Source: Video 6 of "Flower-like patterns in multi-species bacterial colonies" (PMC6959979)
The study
The authors grow Acinetobacter baylyi, which crawls on soft surfaces by twitching motility, together with an Escherichia coli strain that is almost non-motile on agar. They film how the colonies develop and use mutants and mathematical models to ask what shapes them. The A. baylyi used here is T6SS+, meaning it has the Type VI Secretion System and can kill E. coli on direct contact.

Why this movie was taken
In most experiments the two species are mixed before inoculation. Here they were inoculated separately, a small distance apart, on 10 mL LB agar (0.75% agar). Plates in this study are normally 8.5 cm Petri dishes kept at 37 °C and imaged with a custom 'milliscope'. The E. coli strain carries constitutive mTFP (teal) and A. baylyi carries mCherry, but the channel of this single-panel greyscale movie is not stated, nor is which spot is which species. Handwriting on the dish is visible. The printed clock runs from 0 to 2545 min. No scale bar.

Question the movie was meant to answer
When the two species start from separate spots, how does each spread over the agar, and what does the growth look like where they meet and elsewhere?

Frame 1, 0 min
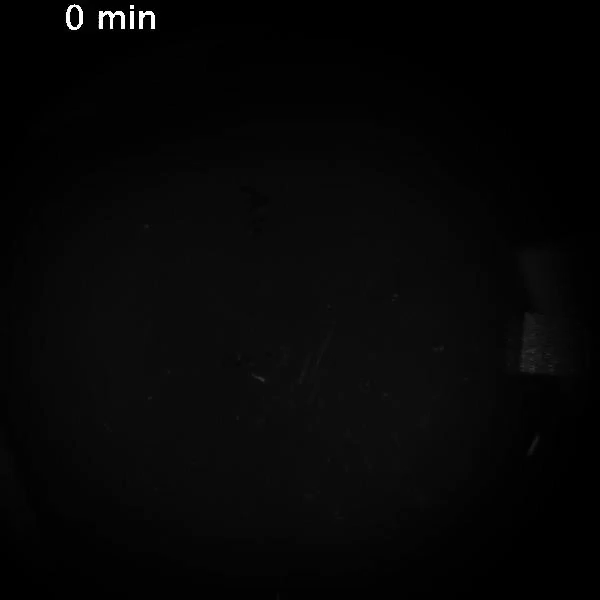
Two bacteria that spread in very different ways have been placed a short distance apart on soft, nutrient-rich agar. *A. baylyi* crawls by twitching: type IV pili extend, grip the surface and retract, pulling cells outward, so its front can advance faster than growth alone would push it. The nearly non-motile *E. coli* should normally enlarge its colony mainly by dividing and shoving neighbours outward. *A. baylyi* also carries the Type VI Secretion System, a contractile needle that injects toxic effectors into touching cells, so it can kill *E. coli* only at direct contact.

Separate inoculation means neither species begins inside the other's colony. Each must first grow and spread alone, and killing, competition for nutrients, or physical pushing and carrying of one species by the other can begin only as they approach or meet. The experiment asks what happens at that boundary and away from it.

At 0 min, neither inoculum has built a detectable colony. The plate is almost dark as recorded, and even strong brightening shows only diffuse background with scattered specks and scratch-like streaks, none identifiable as bacterial growth. The founding cells are probably too few to detect, and neither species' starting spot can be identified yet.

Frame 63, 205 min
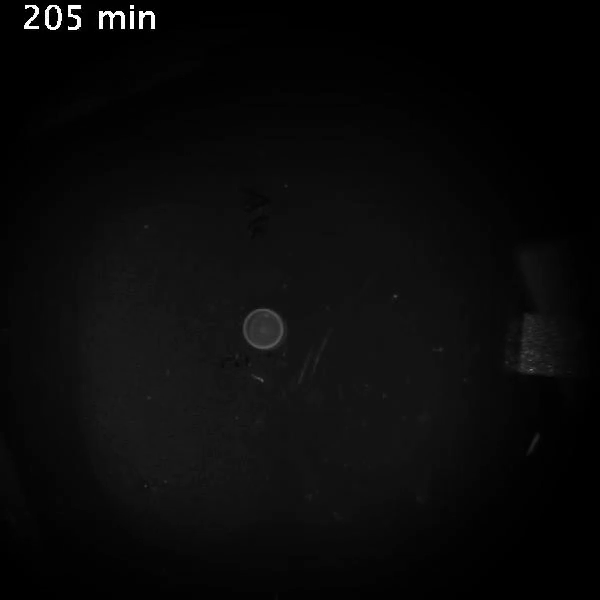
One inoculum has come out of lag and is multiplying in place. A colony first becomes detectable between 65 and 105 min as a faint disc, and then its signal climbs steeply to 205 min while its diameter stays essentially fixed. The cells are therefore filling and thickening the footprint of the original drop rather than moving outward. At 37 °C on LB, *E. coli* typically doubles every 20–30 min, so a few generations could account for this rise; accumulation and maturation of fluorescent protein may add to it.

The rim brightens most. Probably the drying drop carried more founding cells to its edge (the coffee-ring effect), and rim cells also draw on fresh agar outside.

The lack of spreading fits *E. coli* but does not identify it, since *A. baylyi* could still be building up before twitching outward. The second inoculum remains undetected, either too sparse or poorly visible in this channel, so no contact or killing can be inferred yet.

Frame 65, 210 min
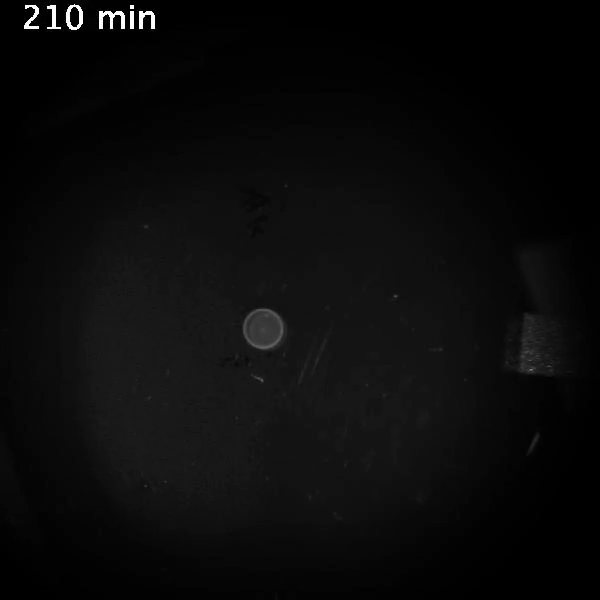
The cells are still multiplying inside the colony's fixed footprint. Its interior signal is roughly a fifth higher than 5 minutes earlier, and this step belongs to a steady climb in the neighbouring frames. Over the preceding hour that signal doubled about every 28 min, close to the usual doubling time of *E. coli* on LB at 37 °C. Five minutes of growth at that pace would add about an eighth, so the rest is probably frame-to-frame variation. Its diameter is the same, and the dense rim still surrounds a thinner interior with no fringe of cells beyond it.

The unchanged edge shows that no fast outward movement has started. Twitching *A. baylyi* might not show a measurable advance in so short a time either, so this does not settle which species it is. The second inoculum is still undetected, and there is no sign yet of an encounter between the two species.

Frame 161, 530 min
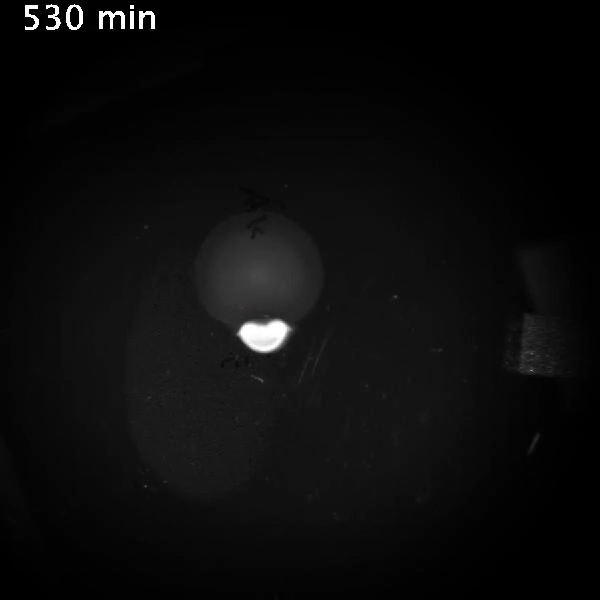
The second colony has spread into the first and is deforming it. It appears as a faint disc by about 235 min, at first fills a drop footprint about as wide as its neighbour's without moving, and from about 300 min widens at a roughly steady rate to about three times the other colony's diameter, while the first colony's free edge barely moves. That contrast makes the spreader very probably *A. baylyi*, advancing by twitching once it has built up, and the compact colony *E. coli*, resolving the earlier uncertainty.

The fronts meet around 370 min. By 425 min the *E. coli* colony is flattened and indented on the contact side and brightest there. By 530 min the contact face has retreated by about a quarter of the colony's diameter and the colony is a cap with two shoulders drawn out sideways along the *A. baylyi* front. The retreat slows to almost nothing while *A. baylyi* runs on freely to either side, so the *E. coli* mass also holds that part of the front back. Probably the collective push of twitching cells displaces and piles up *E. coli*, while continued growth adds signal throughout, though saturation now hides density differences.

T6SS killing at the contact face could help erode that edge, but killing alone would not widen the colony into shoulders. Most *E. coli* deeper inside should be beyond needle reach.

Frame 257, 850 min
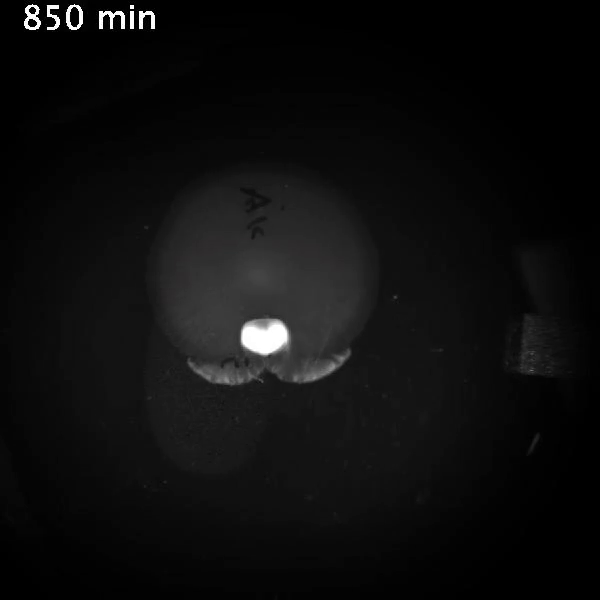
The expanding *A. baylyi* colony has wrapped around the *E. coli* colony and is carrying *E. coli* cells outward. *A. baylyi* widens by about three-quarters, while the dense *E. coli* core stays in place. By 640 min *E. coli* forms thin arcs running from the core's flanks along the *A. baylyi* edge. By 850 min these have become two broad lobes, nearly meeting behind the core with a cleft between them where the front lags.

The lobes' outer edge lies on about the same circle as the rest of the *A. baylyi* front, so *E. coli* is probably riding on its neighbour's twitching and dividing where agar is fresh. Its signal is strongest at that edge, with roughly radial streaks behind, perhaps trails of cells left by the advance.

The push against the core has ended: its contact face retreats no further, and its shoulders are gone, probably drawn off to seed the arcs. A dimmer band fills the earlier indentation and gains signal during the interval, so *E. coli* is probably growing back into that space. Killing or thinning there could explain why the band is still dim, but it is not clearing the core.

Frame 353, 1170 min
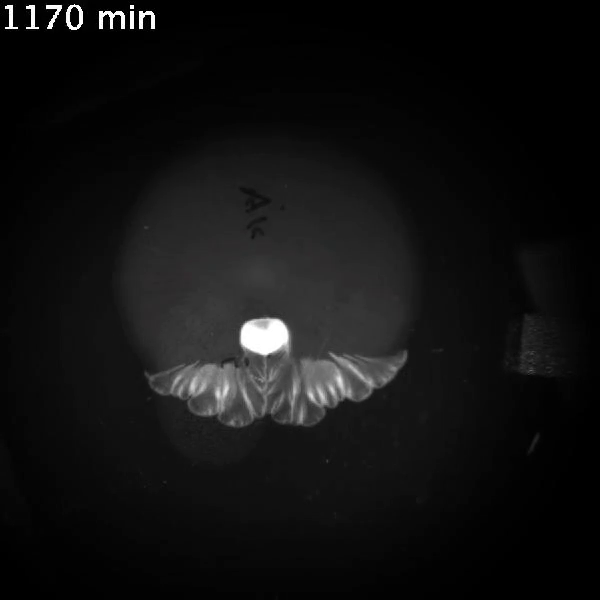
The mixed front has become unstable and broken into petals. *A. baylyi* keeps widening and the *E. coli* lobes advance with it at a similar overall rate, but their nearly smooth edge ripples by about 960 min and is clearly scalloped by 1065 min, while the *E. coli*-free front stays smooth. Probably *E. coli* crowding the edge locally resists or slows twitching: bulges run ahead, and *E. coli* collects in the lagging notches, holding them back further.

Bright spokes trail inward from many notches, so the pattern behind is partly a record of where *E. coli* collected. The two lobes have joined along a seam with inward-slanting branches, suggesting that flanking petals converge there.

The *E. coli* signal also strengthens within the lobes, consistent with growth outpacing contact killing. The core stays put, and its dim contact band has partly brightened, weakening the idea of progressive killing or thinning there.

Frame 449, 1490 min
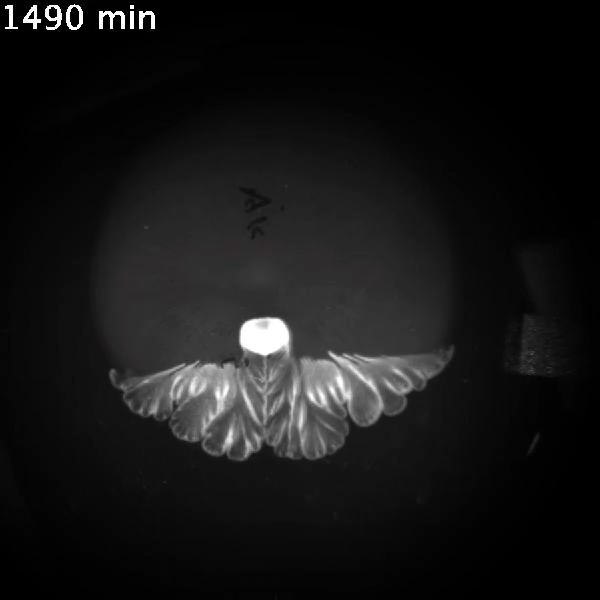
The mixed front keeps advancing, and its petals now compete and subdivide. The *A. baylyi* disc widens by about a fifth, though unevenly: its *E. coli*-free edge gains little more than half as much ground on one flank as on the other. The *E. coli*-bearing edge moves outward by a similar average distance, so the passengers still keep pace. Beside the seam, the petals broaden, the one on one side spreading across the track of smaller neighbours, and their rims break into finer scallops with new spokes inside. Probably a faster bulge fans out and closes off its neighbours, then becomes wide enough for the same instability to split it.

Older spokes stay in place while new pattern is added only outside them. This strengthens the idea that the interior is a nearly immobile record of the front's past, with little later mixing.

The lateral tips slide along the disc edge, so *E. coli* occupies a somewhat larger share of the front. It does not visibly invade the established *A. baylyi* lawn, where exhausted nutrients, crowding and T6SS killing could each exclude it. The core keeps its place and outline, and its contact band brightens a little more.

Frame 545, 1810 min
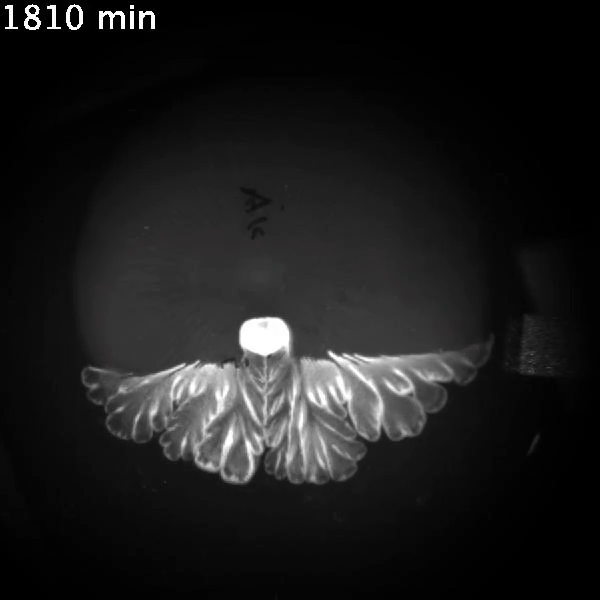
*A. baylyi* is still pushing outward and carrying *E. coli* with it, and the lead keeps changing hands among the petals. The disc widens by about 13%, a gain about a fifth smaller than in the previous interval, and it is growing lopsided. On one flank the *E. coli*-free front advances only about half as far as on the other, so something local, perhaps drier or poorer agar, is probably slowing twitching there. Just beside the seam, one petal rounds out into a leader with a thick *E. coli* rim around a dimmer interior. On the other side, a formerly leading petal narrows while its outer neighbour broadens and draws level. *E. coli* probably gathers as a moving band at the edge of the twitching cells, and wherever that band is thinner a bulge gains ground.

The seam's outer end has nearly stalled while its flanking petals run past it, leaving a deep, *E. coli*-poor cleft. Their convergence there has therefore largely ended. At the lateral tips, new small petals open along the disc edge; on the slower flank they already project slightly past the neighbouring *E. coli*-free edge.

Older spokes hold position but look brighter, suggesting continued local growth or reporter accumulation, with no obvious clearance by T6SS killing.

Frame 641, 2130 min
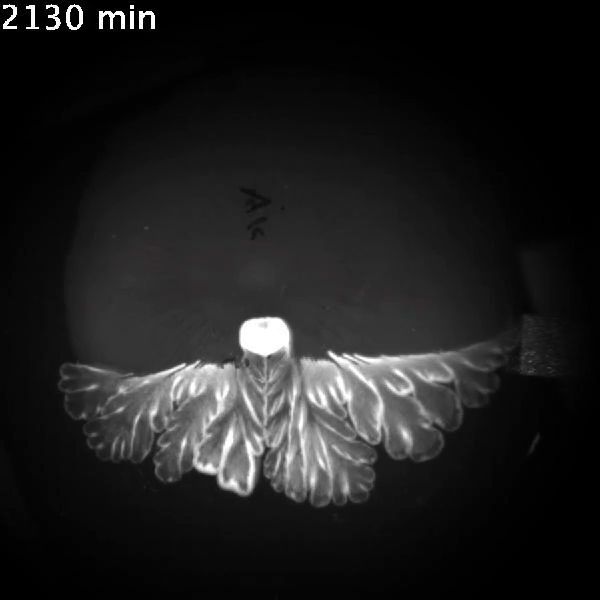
*A. baylyi* still pushes the mixed front outward, but the advance is now very uneven, and the most *E. coli*-laden petal is losing its lead. The petal beside the seam with the thick *E. coli* rim gains only about half as much ground as the fan across the seam. Its rim brightens and thickens, and its tip flattens and then dents inward. The fan, with a thinner, finely scalloped rim, overtakes it and adds new lobes and spokes. This strengthens the idea that accumulated *E. coli* obstructs twitching, although poorer local access to fresh agar could also slow that petal.

Farther along the fan's side, a narrow petal nearly stops while both neighbours run past it. One of them widens and splits around a new spoke, again pairing broadening with subdivision.

*E. coli* is not a uniform brake, however. On the slower flank the *E. coli*-free *A. baylyi* front now gains less than half as much ground as the *E. coli*-bearing petals beside it, which clearly stick out past the disc edge. On the opposite flank the pure front keeps moving and the two stay roughly level. The core, older spokes and seam cleft stay fixed, with no clear loss of *E. coli* to contact killing.

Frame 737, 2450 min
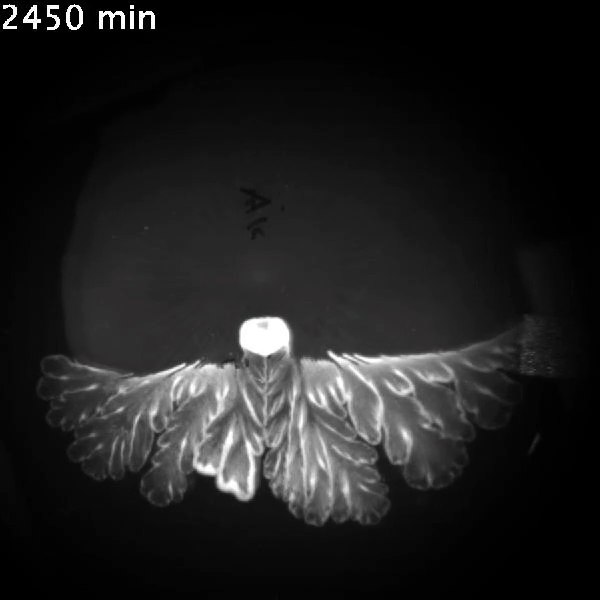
*A. baylyi* keeps driving most of the mixed front outward, while the most *E. coli*-laden petal has almost stopped. Its tip dent deepens into two blunt lobes behind a thick, bright rim, but it gains only about a quarter of the ground gained by the fan across the seam. The next large petal beyond the fan advances even more and fans out, its new margin thin and beaded. This again links heavy *E. coli* accumulation with slow advance, although *E. coli* might also accumulate because twitching there has slowed. Dimmer new growth suggests that fast petals carry fewer *E. coli*, though uneven illumination may contribute.

At the slower flank, the *E. coli*-bearing tip runs still farther past the neighbouring *E. coli*-free edge, which barely moves. On the opposite flank the pure front still gains about as much as the *E. coli*-bearing petals beside it, so *A. baylyi* alone has not generally lost the ability to spread; local drying or nutrient loss could be stalling it on one side. Whatever stalls it there does not stop the *E. coli*-bearing petals next to it. The core and older spokes stay fixed.

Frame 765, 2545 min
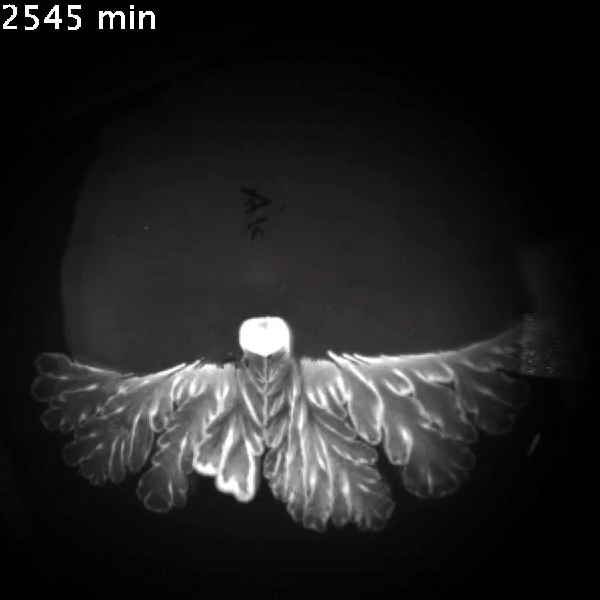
*A. baylyi* is still carrying *E. coli* outward on the thin-rimmed petals, while the most *E. coli*-laden petal is essentially stalled. Over these 95 minutes the fan across the seam, the next large petal and the outer petals on both flanks each gain a small, similar distance. The thick-rimmed, notched petal barely moves. Fresh agar is therefore still supporting advance on either side of it, making a plate-wide nutrient limit unlikely, though local shading by its neighbours remains possible.

At the slower flank, the *E. coli*-bearing tip pulls farther past the *E. coli*-free edge, which does not measurably advance. With petals right beside it still moving, the pure front has probably stalled there for a local reason.

The core, spokes and seam stay fixed. Overall, petals formed only where *E. coli* reached the moving front; the *E. coli*-free front stayed smooth. *E. coli* thus gained territory despite its neighbour's T6SS, probably because transport and growth at the edge outpaced contact killing.

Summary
*A. baylyi* crawls by pulling on type IV pili, whereas nearly non-motile *E. coli* must grow in place or be carried. No colony was detectable at 0 min. A compact colony filled its drop footprint by 205 min; a second appeared by about 235 min and spread steadily from about 300 min. Their contrasting spread identifies them as very probably *E. coli* and *A. baylyi*, respectively. They met near 370 min. *A. baylyi* pushed the *E. coli* contact face back by about a quarter of the colony's diameter (530 min), then wrapped around it. Flank *E. coli* rode outward along the advancing edge, forming two lobes by 850 min, while the core stayed put and its dented side slowly filled in. The mixed edge rippled by about 960 min and broke into petals by 1065–1170 min. *E. coli* probably slows twitching where it accumulates, so thinner stretches run ahead, although the mixed front as a whole was never slower than the pure one. Petals widened, split and overtook one another until 2545 min, leaving nearly fixed spokes as a record of earlier fronts. The *E. coli*-free front stayed smooth but slowed progressively on one flank and stalled there. Any contact killing by T6SS did not prevent *E. coli* from gaining ground.

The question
The movie answers clearly how the growth looks and partly why. Alone, *E. coli* stayed compact while *A. baylyi* formed a widening, smooth disc (205–530 min). After contact, *E. coli* spread far beyond its own colony, but only with the moving *A. baylyi* front (850 min). Petals formed where *E. coli* was at that front, while the *E. coli*-free edge formed none (1170, 2130 and 2545 min). In the study's premixed colony (Video 1, on softer 0.5% agar) petals ring the whole edge. Premixing is therefore unnecessary for petals; meeting at an expanding edge is enough. Species identities, carriage by twitching and *E. coli* slowing the front remain inferences, because there is one channel, one plate and no mutant comparison here.

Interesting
1. At one flank *E. coli*-bearing petals edge past the pure *A. baylyi* front by 1810 min and keep going after it stalls (2130–2545 min). At the opposite flank the pure front keeps moving (through 2450 min) and the two stay roughly level, so the stall is local. Soft agar dries faster than stiffer agar (PMC5542475); *E. coli* might wet the surface or alter nutrients. Clear observation, low confidence in cause. Test with replicate plates, rotated inocula and controlled humidity.

2. The petal with the heaviest *E. coli* rim dents and almost stops (2130–2545 min). *E. coli* load may obstruct twitching, or stalling may let *E. coli* accumulate. Moderate confidence in the link. Two-channel imaging could show whether rim density rises before speed falls; varying *E. coli* dose would test causation.

3. Behind the front, the border between the *E. coli* sector and the *A. baylyi* lawn barely moves, and older spokes persist and brighten until about 2130 min. In *Vibrio cholerae*–*E. coli* contests, large sensitive domains survive because killing is confined to their edge (PMC4619000). Starvation or crowding may also freeze both populations here, or dead cells may shield those behind. Low confidence. Compare T6SS-negative *A. baylyi*, with viability staining and local plating; fluorescence alone does not prove survival.

